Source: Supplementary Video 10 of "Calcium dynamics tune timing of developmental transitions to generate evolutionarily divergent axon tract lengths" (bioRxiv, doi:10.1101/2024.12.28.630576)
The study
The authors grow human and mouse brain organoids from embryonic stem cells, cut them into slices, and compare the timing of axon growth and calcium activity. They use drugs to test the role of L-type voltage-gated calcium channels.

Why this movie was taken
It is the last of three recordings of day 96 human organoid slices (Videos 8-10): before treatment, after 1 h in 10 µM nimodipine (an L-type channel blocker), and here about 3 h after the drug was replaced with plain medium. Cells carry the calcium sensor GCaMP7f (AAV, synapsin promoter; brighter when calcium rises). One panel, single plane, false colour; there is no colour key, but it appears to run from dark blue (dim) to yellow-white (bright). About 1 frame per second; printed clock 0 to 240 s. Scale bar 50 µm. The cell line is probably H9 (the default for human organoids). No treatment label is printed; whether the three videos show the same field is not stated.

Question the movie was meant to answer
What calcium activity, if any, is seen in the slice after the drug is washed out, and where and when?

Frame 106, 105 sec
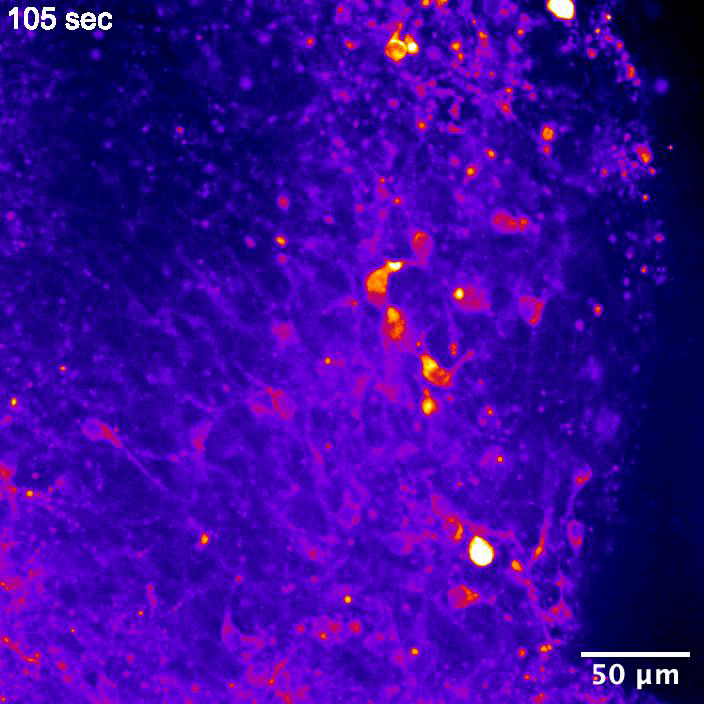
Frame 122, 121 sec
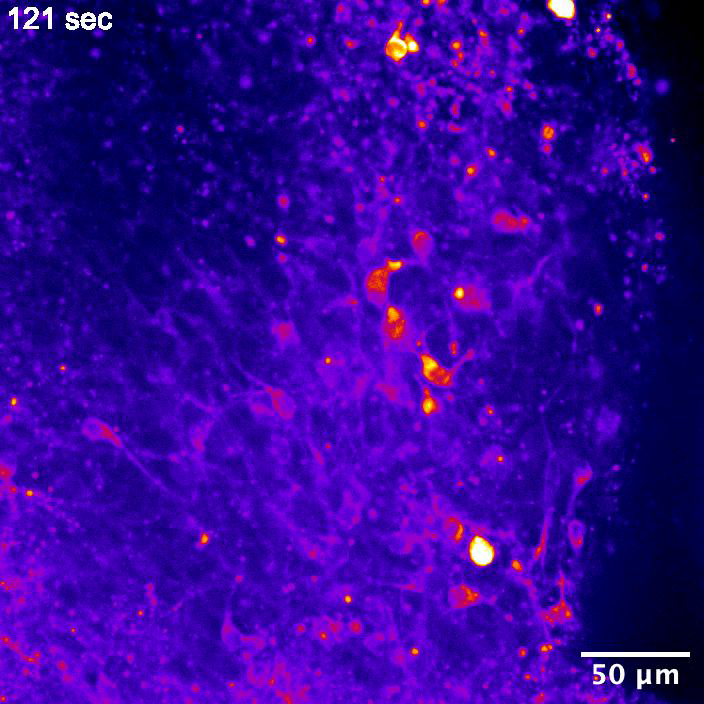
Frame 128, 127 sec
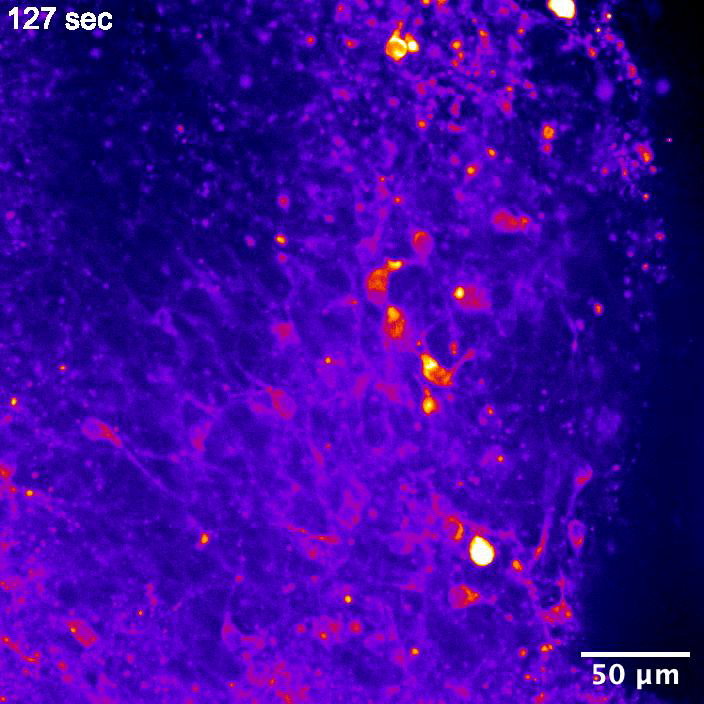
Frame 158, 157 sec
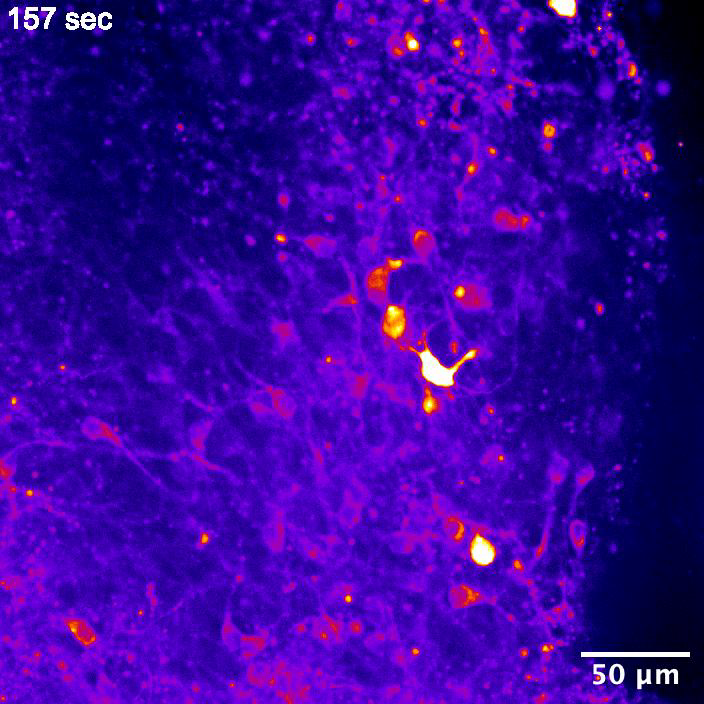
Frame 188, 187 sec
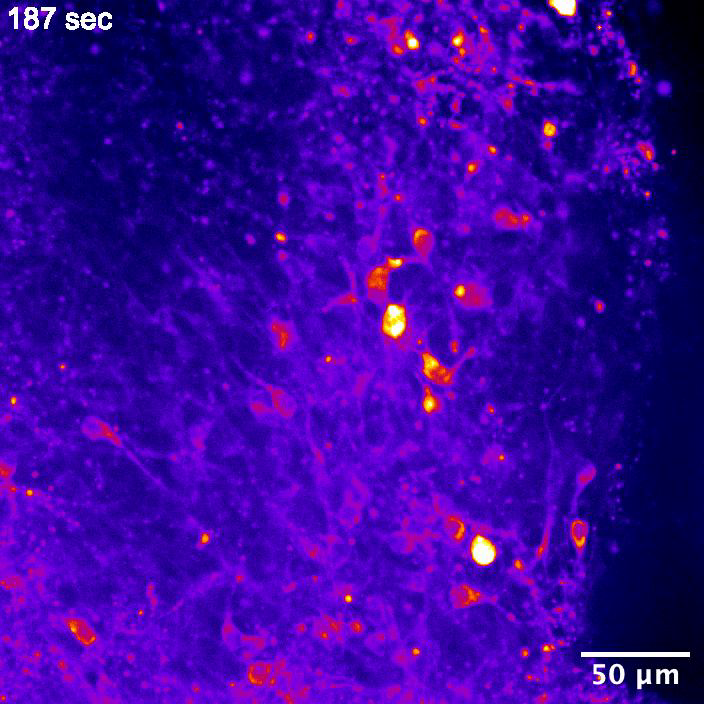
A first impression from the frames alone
Single neurons hold calcium high in abrupt, long, repeatable plateaus without a population burst. Seen: the upper chain cell jumps to saturation within about 2 s at 75-77 s and again at 194-196 s, and holds about 20 s each time. The lower chain cell holds nearly 40 s (136 to about 175 s) and the deep lower neuron more than 70 s, while the neuropil shows no shared surge. Known: GCaMP7f itself switches off far faster than this, so calcium or its entry must last. Inference: the near-equal duration in one cell and the fast on, long hold, slow off suggest a bistable cell-autonomous state, such as a plateau depolarisation supported by a persistent calcium or sodium current, or prolonged store release. Network-driven bursts fit less well. Saturation hides the peak shape, and it is unknown whether washout exaggerates the plateaus (rebound) or only restores them.

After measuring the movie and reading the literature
Single neurons hold calcium high, many in pulses
In one human brain organoid slice after a calcium-channel blocker was washed out, single neurons stay bright for roughly 10 to 80 seconds at unrelated moments; in 8 of 16 measured cells at least one such bout shows several pulses, and similar long bouts were already present before the drug.

Neurons in this day-96 human organoid slice do stay bright for a long time, each at its own moment. The upper chain cell switches on within about 2 s at 75 s and again at 194 s and stays above half-height for 27 and 26 s. Its soma is clipped, but its unsaturated end gives 22 s both times. Over 16 hand-picked cells, 32 bouts of at least 10 s have a median near 24 s and a maximum of 84 s. The neuropil is steady, and co-activity is no greater than after random time shifts (p=0.52).

What the holds are made of is mixed. In the lower chain cell, one of the reader's examples, an unsaturated process resolves the 38 s hold into jumps about 3 s apart; a lone transient there decays in about 3 s. That meets the reader's own refutation test for this cell. Two or more internal dips appear in 13 of 32 bouts, in 8 of 16 cells. The other bouts have one dip or none, and the upper cell has none, so pulses are not the visible rule here; at one frame per second their absence does not prove a plateau either. Repeatability is also limited: other cells give 23 and 33 s, or 12 and 21 s.

The before-drug movie, Video 8, is unsaturated and shows the same kind of bout, longer and more clearly pulsed: 34 of 55 bouts, in 19 of 20 cells, with about six expected by false alarm. Long holds therefore do not need washout. In nimodipine (Video 9), 0 of about 40 regions had an abrupt onset, while an injected transient was found in 40 of 40. Fields differ, so cell-by-cell recovery cannot be judged. Video 8 cells were also co-active beyond chance, so independence holds only for the washout movie.

The best account (inferred, about 60%) is slow burst firing with summed transients, absent when L-type channels are blocked. A true plateau state remains possible, chiefly for the dip-free cells, whose holds are smoother than simulated irregular trains. Spikes, currents, stores and synaptic drive are untested. A tendency to re-enter after about two minutes beats a shuffle (0 of 1000) but spans two cycles and is absent in Video 8.

The paper shows one event as stills (Extended Data Fig 5a) and reports only recovery; its duration plots concern younger axons. The nearest known result is slow-bursting mouse layer 6b neurons, two with 8.5-35 s bursts. This is a new case of a known kind.

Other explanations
Probabilities are for the main cause and, with the 60% above, sum to 100%.

1. Bistable plateau depolarisation: 20% in general (about 35% for the three dip-free cells alone). For: step on, flat hold, 22 s twice in the upper cell. Against: multi-dip bouts in 8 of 16 cells; unequal durations within cells (23/33, 12/21 s). Nimodipine silence does not discriminate from bursting.

2. Store release: 8%. For: long striatal events are store-driven (PMC3893197). Against: 0 of about 40 regions with abrupt onsets in nimodipine; but L-type entry could feed stores.

3. Network drive: 7% in Video 10. Against: co-activity at chance, p=0.52. For, and against my reading: Video 8 cells are co-active beyond chance (variance test p<0.001; mean r 0.37; peak 90% on, null 95% 80%), so 'cell-autonomous' is not shown before the drug. No synaptic blocker was used.

4. Stress, over-expression or artefact: 5%. The brightest body is permanently saturated. Drift and saturation alone are rejected (registered frames, unsaturated pixels, steady neuropil).

Washout rebound as a modifier: not needed for long holds, as Video 8 has longer ones. Inter-peak intervals are shorter after washout (9 vs 13.5 s) but the field differs and there is no vehicle control.

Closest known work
Nearest: PMC4908144 (passages opened). Mouse layer 6b slow-bursting neurons: regular bursts 1.3-3.1 s; two cells with 8.5-35 s bursts at 0.01-0.03 Hz; rhythm persists under synaptic block. Same: length and slow rate. Differs: mouse, patch clamp, no L-type test. Left as new: seconds-to-minutes calcium bouts in human organoid somata, absent in nimodipine, mixing pulsed and flat forms.

PMC3893197 (opened): striatal neurons, events median 18 s, up to 200 s, mixed bursts and long events. Same: durations, mixture. Differs: store- and mGluR5-driven, TTX-resistant.

PMC6739638 (opened): human cerebral organoids, days 76-104, mostly unsynchronised cells. Same: age, asynchrony. Differs: no plateau analysis in passages read.

PMC11452489 (opened): calcium transients reflect spikes on plateaus; half-width 0.36 s, far shorter.

PMC4877528 (review, opened): early cortical calcium transients need voltage-gated calcium channels; cites human fetal depolarisations (Moore 2014, not opened).

PMC13099384 (not opened, search listing only): CACNA1D variant neurons with aberrant calcium signalling.

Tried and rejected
'Mostly trains' as a claim for Video 10: withdrawn after counting (13 of 32 bouts, 8 of 16 cells). Automatic regions in Video 10 (80): many drifting puncta, timer digits or drift, so the pooled durations are unused. Video 5 durations not interpretable. Rebound as the source of long holds rejected by Video 8. Field-wide surge in Video 10 rejected by shift test. A repeating firing order between cells is not claimed: two cycles cannot test it. Two searches for human fetal depolarisation papers found no open copy. The a check noise floor for the left-bottom cell was invalid (an onset in the window) and is unused.

